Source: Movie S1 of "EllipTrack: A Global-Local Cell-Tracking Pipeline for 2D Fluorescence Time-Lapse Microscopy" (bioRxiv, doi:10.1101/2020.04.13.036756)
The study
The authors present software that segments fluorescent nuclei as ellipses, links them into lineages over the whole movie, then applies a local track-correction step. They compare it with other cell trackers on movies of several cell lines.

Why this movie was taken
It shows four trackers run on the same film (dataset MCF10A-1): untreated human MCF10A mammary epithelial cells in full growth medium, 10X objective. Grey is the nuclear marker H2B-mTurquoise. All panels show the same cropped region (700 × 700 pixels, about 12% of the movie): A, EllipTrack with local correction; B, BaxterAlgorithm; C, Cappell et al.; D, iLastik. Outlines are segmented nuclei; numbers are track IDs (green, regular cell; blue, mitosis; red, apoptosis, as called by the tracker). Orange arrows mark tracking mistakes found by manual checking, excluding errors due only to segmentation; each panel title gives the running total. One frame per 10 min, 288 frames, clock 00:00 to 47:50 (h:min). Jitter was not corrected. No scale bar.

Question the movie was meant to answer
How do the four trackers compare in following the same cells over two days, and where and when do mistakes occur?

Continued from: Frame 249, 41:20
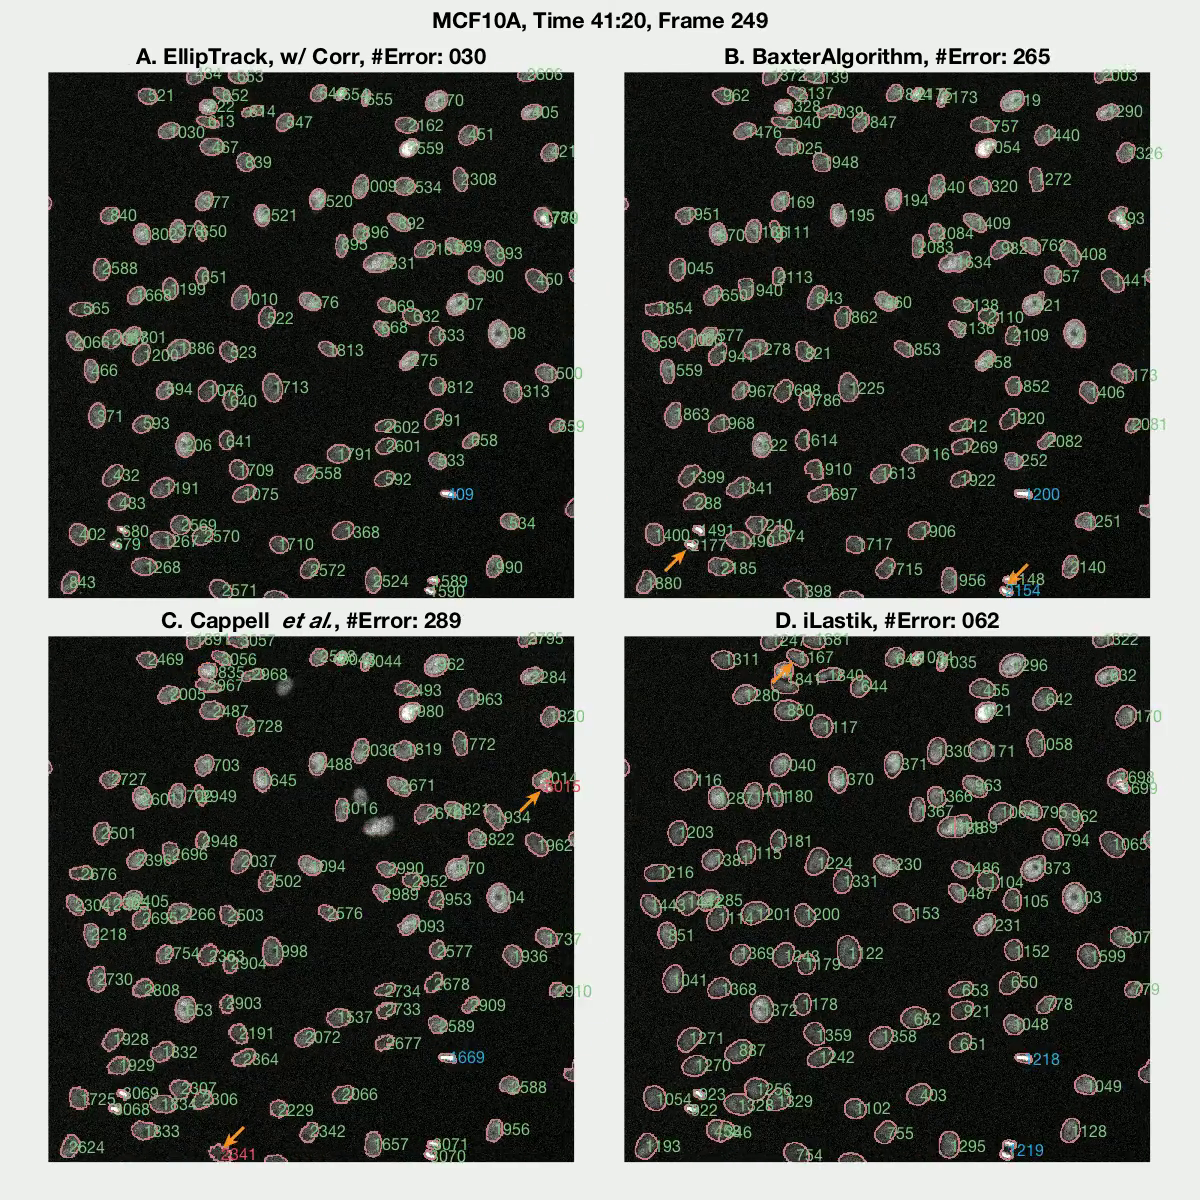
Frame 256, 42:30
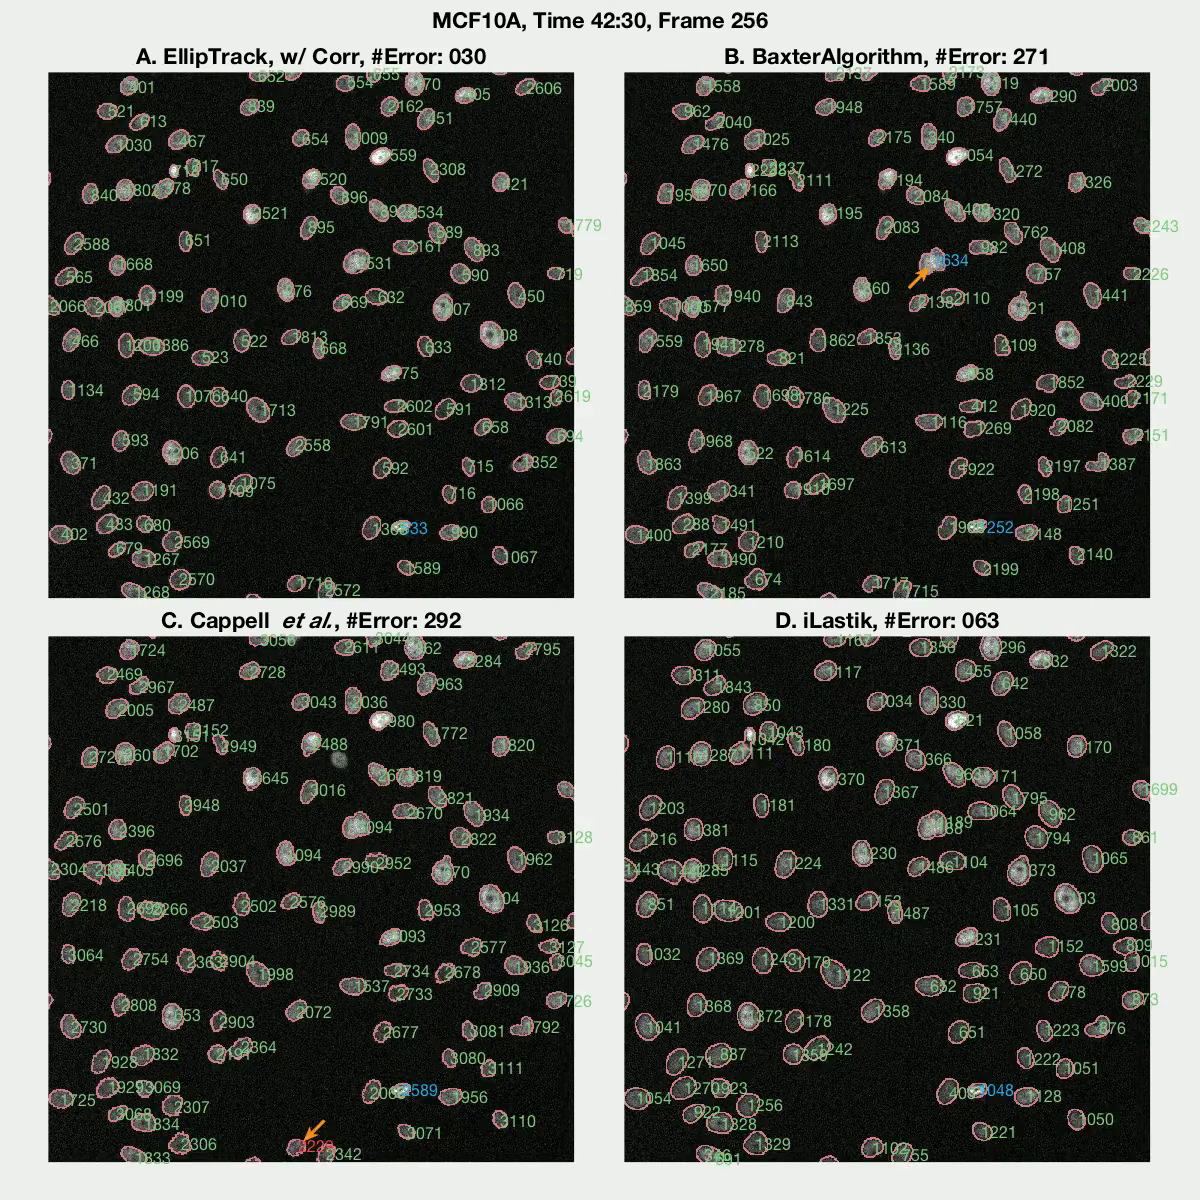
The division rate falls from nine to four cells in 70 minutes, perhaps because the cluster with similar cycle timing has mostly divided. The plate thought to be sister to the lower-margin pair separates by 41:30, supporting near-matched timing. A cell at the right edge and one at lower right are pairs by 42:00. At upper left a nucleus condenses by 41:40, is an edge-on plate at 42:00 and two masses by 42:10. One of those daughters is still bright at 42:30 while the other has dimmed, so sisters need not decondense in step. Another cell at lower right is now a flat condensed bar beside an interphase neighbour, called mitotic by all four trackers.

Upper-left nuclei drift left while the ring-shaped one barely moves, so this is migration. The large oval's daughter remains bright nearly 17 h after birth. A large lobed nucleus in the centre holds more than twice the typical H2B signal. EllipTrack and iLastik derive it from the two daughters of the 28:50 edge-on plate, which have lain together as one body since about 33:20, so it may be a binucleate cell; Baxter now calls it mitotic.

iLastik mistakes two overlapping nuclei for a division, and Cappell calls an intact one apoptotic. Totals: EllipTrack 30 (unchanged), Baxter 271, Cappell 292, iLastik 63.

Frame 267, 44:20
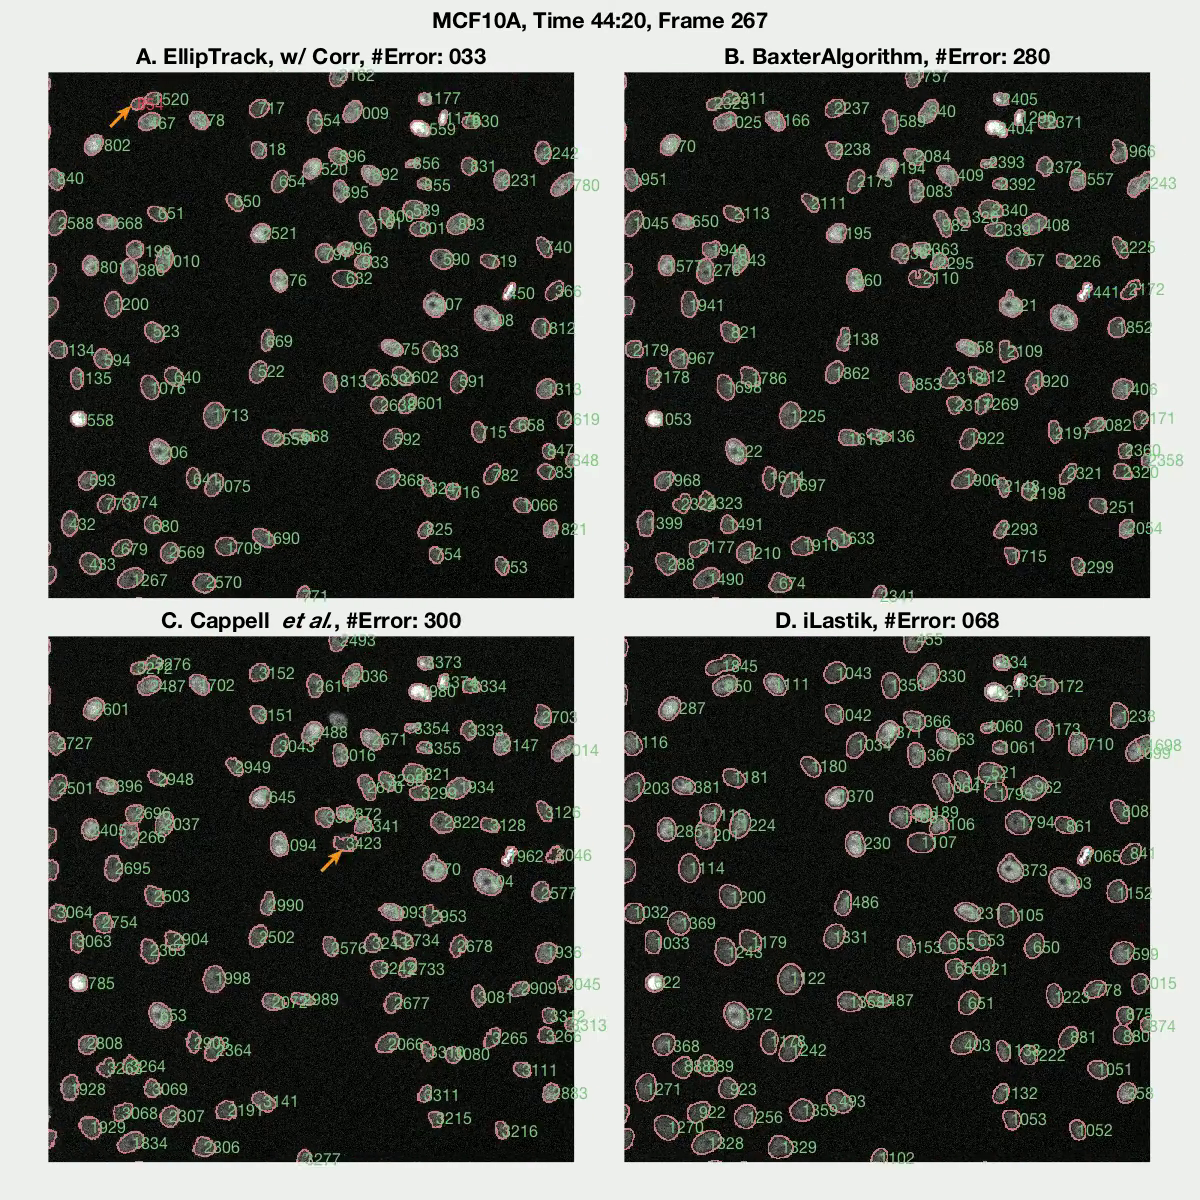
The culture's division rate rebounds, with about ten cells separating chromosomes in 110 minutes, so the lull was probably chance rather than a spent cohort. The flat lower-right bar becomes a pair by 42:50, and its daughters crawl about four nuclear lengths apart. At upper left, the slower-decondensing daughter has now dimmed like its sister.

The large lobed nucleus goes through one tripolar division. Its chromatin forms a hollow ring at 43:10, as in prometaphase, then a three-armed plate at 43:20–43:30, and at 43:40 three well-separated condensed masses; three small dim nuclei lie there by 44:20. Because the body held both earlier sisters, the likeliest cause is a cell left binucleate, with doubled centrosomes, when cytokinesis failed or regressed. In treated RPE-1 and lung cancer cells, sisters were seen to re-fuse and such cells to divide multipolarly [PMC4891019]; centrosomes are not labelled here. Baxter's mitosis call at 42:30 was early.

Near the top, a newly separated pair is still condensed, while a bright bar at right is probably in metaphase, labelled regular by all. The large oval's absent daughter apparently returns at left: three trackers give the sisters consecutive IDs. Both stay bright over 18 h after birth.

EllipTrack calls two nuclei apoptotic. Totals: EllipTrack 33, Baxter 280, Cappell 300, iLastik 68.

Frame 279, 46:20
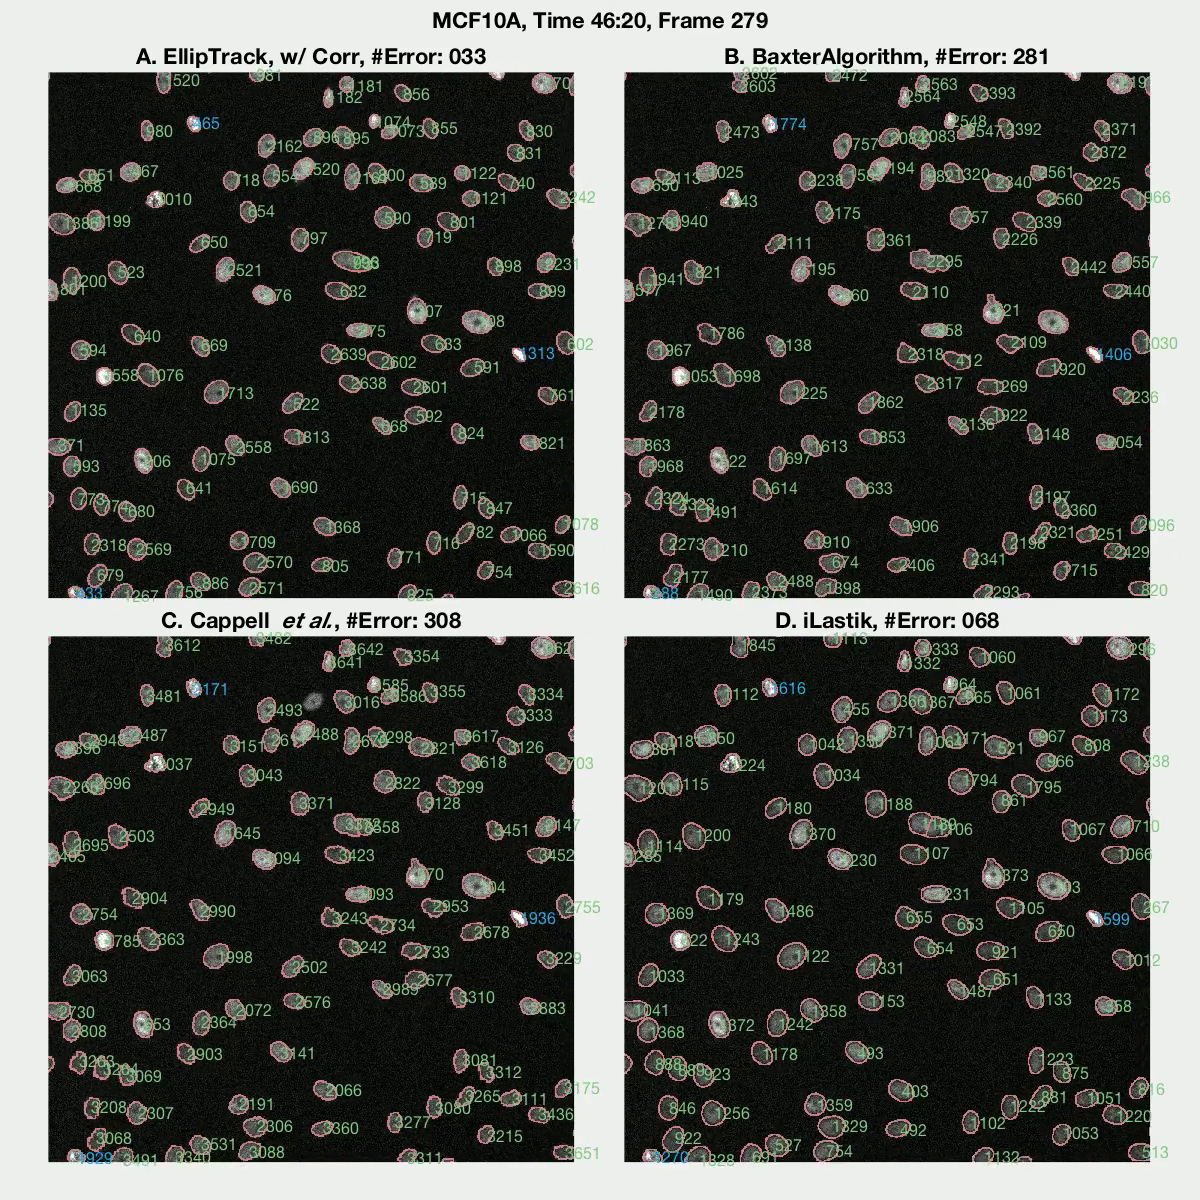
The culture is still cycling near the end of its second day. At least five cells separate their chromosomes in two hours, and four more are condensed now. The bright bar at right was in metaphase, as suspected: it is a pair by 44:40. An upper-left cell condenses at 44:40, splits by 45:00, and its daughters soon dim and part. Three upper-right cells follow between 45:40 and 46:20. In one of these families, one sister remains brighter than the other, again suggesting that decondensation need not be matched.

All four trackers call three of the current condensed nuclei mitotic. The fourth, irregular and bright at upper left, is labelled regular, though it is probably in prometaphase.

One of the large oval's daughters leaves through the top. The other remains bright and undivided more than 20 h after birth. The large nucleus beside the ring-shaped one bears a small bud, possibly a nuclear bleb or a micronucleus. By EllipTrack and iLastik IDs it is a daughter of the large neighbour that divided at 13:30. Neither it nor its sister at lower left has divided in nearly 33 h, and both have grown large, so part of this culture has left the cycle or replicates without dividing.

Cappell and Baxter call living central nuclei apoptotic. Totals: EllipTrack 33, Baxter 281, Cappell 308, iLastik 68.

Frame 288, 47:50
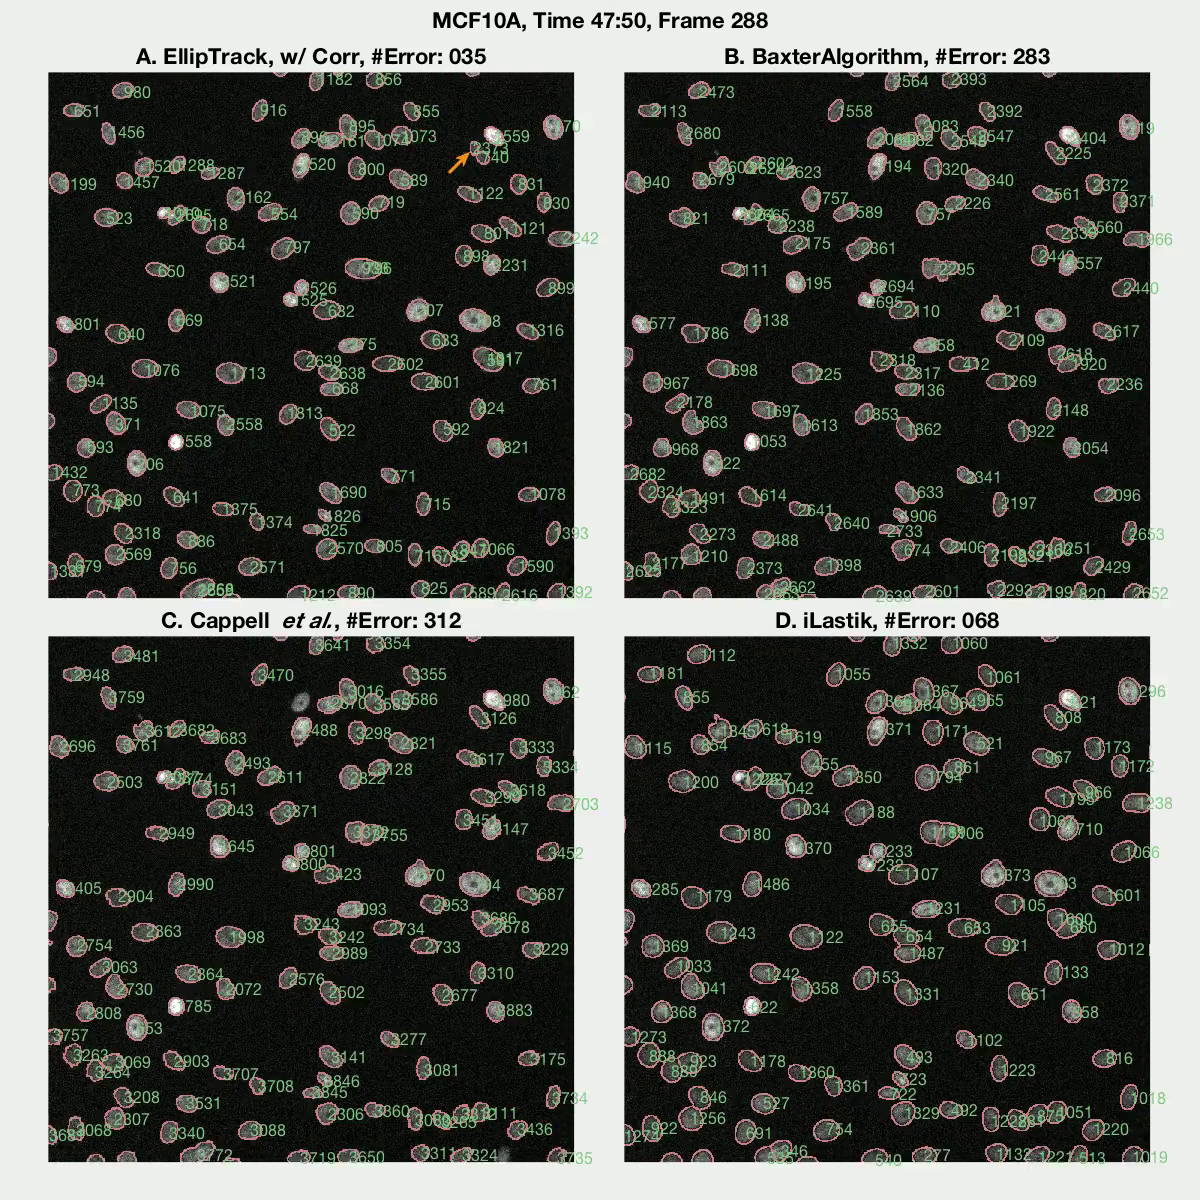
The culture ends its second day still proliferating, with at least eight cells separating chromosomes in 90 minutes. From about thirty nuclei at the start, divisions plus immigration have filled the field. The irregular upper-left nucleus was in mitosis, as suspected: it stays condensed until 46:50 and is a pair by 47:00, one sister still small and very bright 50 minutes later, the other dim. A central cell is condensed by 46:30, holds an edge-on plate at 46:50 and 47:00, and has split by 47:10, fitting slow alignment followed by rapid anaphase. A lower-group cell follows by 47:40.

The large oval's absent daughter apparently returns through the top, since EllipTrack and iLastik give the sisters consecutive IDs. Both remain bright and undivided 22 h after birth. The ring-shaped nucleus, present since the first frame, has not divided in 48 h although its H2B signal has risen by about half, and its neighbour keeps its bud.

EllipTrack and Cappell err at the upper-left division. Final totals: EllipTrack 35, Baxter 283, Cappell 312, iLastik 68 (unchanged). Across the movie, crowding, passing neighbours and mitosis caused most visible mistakes.

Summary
MCF10A epithelial cells keep proliferating and migrating for two days in full medium, and the population spreads from about thirty nuclei to a filled field (00:00, 47:50). H2B-mTurquoise reports chromatin state. It is diffuse in interphase, bright and compact when chromosomes condense, then a paired signal at anaphase that dims as daughters decondense, usually within an hour. Alignment outlasts separation: one cell condenses at 39:30, holds a plate at 39:40–39:50, then parts within one 10-min frame.

Division is mostly asynchronous, with local bursts around 21:10–22:20 and 38:00–41:20. Cycles followed by tracker IDs vary from about 13 to 28 h, yet sisters can divide within about 20 minutes of each other. Newborn cells often crawl several nuclear lengths apart. The early left island disperses by 11:50 and immigrants arrive later, so births alone do not explain the rise. Death is rare: two nuclei fade without dividing, by 04:00 and 06:50. Crowding does not visibly stop division: at least eight cells separate chromosomes in the last 90 minutes. A few large cells, however, never divide.

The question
For this crop the movie answers clearly: EllipTrack ends with 35 errors, iLastik 68, Baxter 283 and Cappell 312 (47:50). The order shifts, however. iLastik leads at 24:30 (12 against 16) but falls behind by 32:30, and Cappell passes Baxter for good after 26:40. Baxter often swaps identities in crowds and at mitosis (35:30, 40:10). Cappell often calls living or newborn nuclei apoptotic (24:30). Newborn sisters pressed against a neighbour defeat all four at 16:50.

Causes and generality are answered only partly. This is one crop of one film, pure segmentation errors are excluded, and iLastik and Cappell sometimes leave nuclei unoutlined.

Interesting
1. Two large neighbours compact at 11:50. One divides at 13:30; the other, the ring-shaped nucleus, re-expands without visible chromosome condensation and does not divide in 48 h. By two trackers' IDs, both daughters of the first stay undivided for 34 h. All three enlarge and gain H2B signal, and one daughter grows a bud. In other MCF10A cultures about 96% of cells divide within 24 h and some non-dividers are in reversible quiescence [PMC5608403]; endoreplication is an alternative. The lack of division is fairly certain, the cause is not. DNA content, p21 and a CDK2 reporter would decide.

2. A large lobed nucleus, formed where two sisters came to lie together at about 33:20, makes one ring at 43:10, a three-armed plate, and three masses at 43:40. Tripolar mitosis is now well supported. A binucleate origin through failed cytokinesis is probable, not proven. Membrane and centrosome markers at 1–2 min intervals would test it, and following the three daughters would show whether they survive.

3. The large oval's daughters stay very bright and undivided for 22 h after birth at 25:30. They may carry inherited H2B or extra DNA. Arrest is not needed, since another bright cell here took about 28 h to divide. Their identity across exits relies on tracker IDs; DNA measurement and the uncropped film would help.

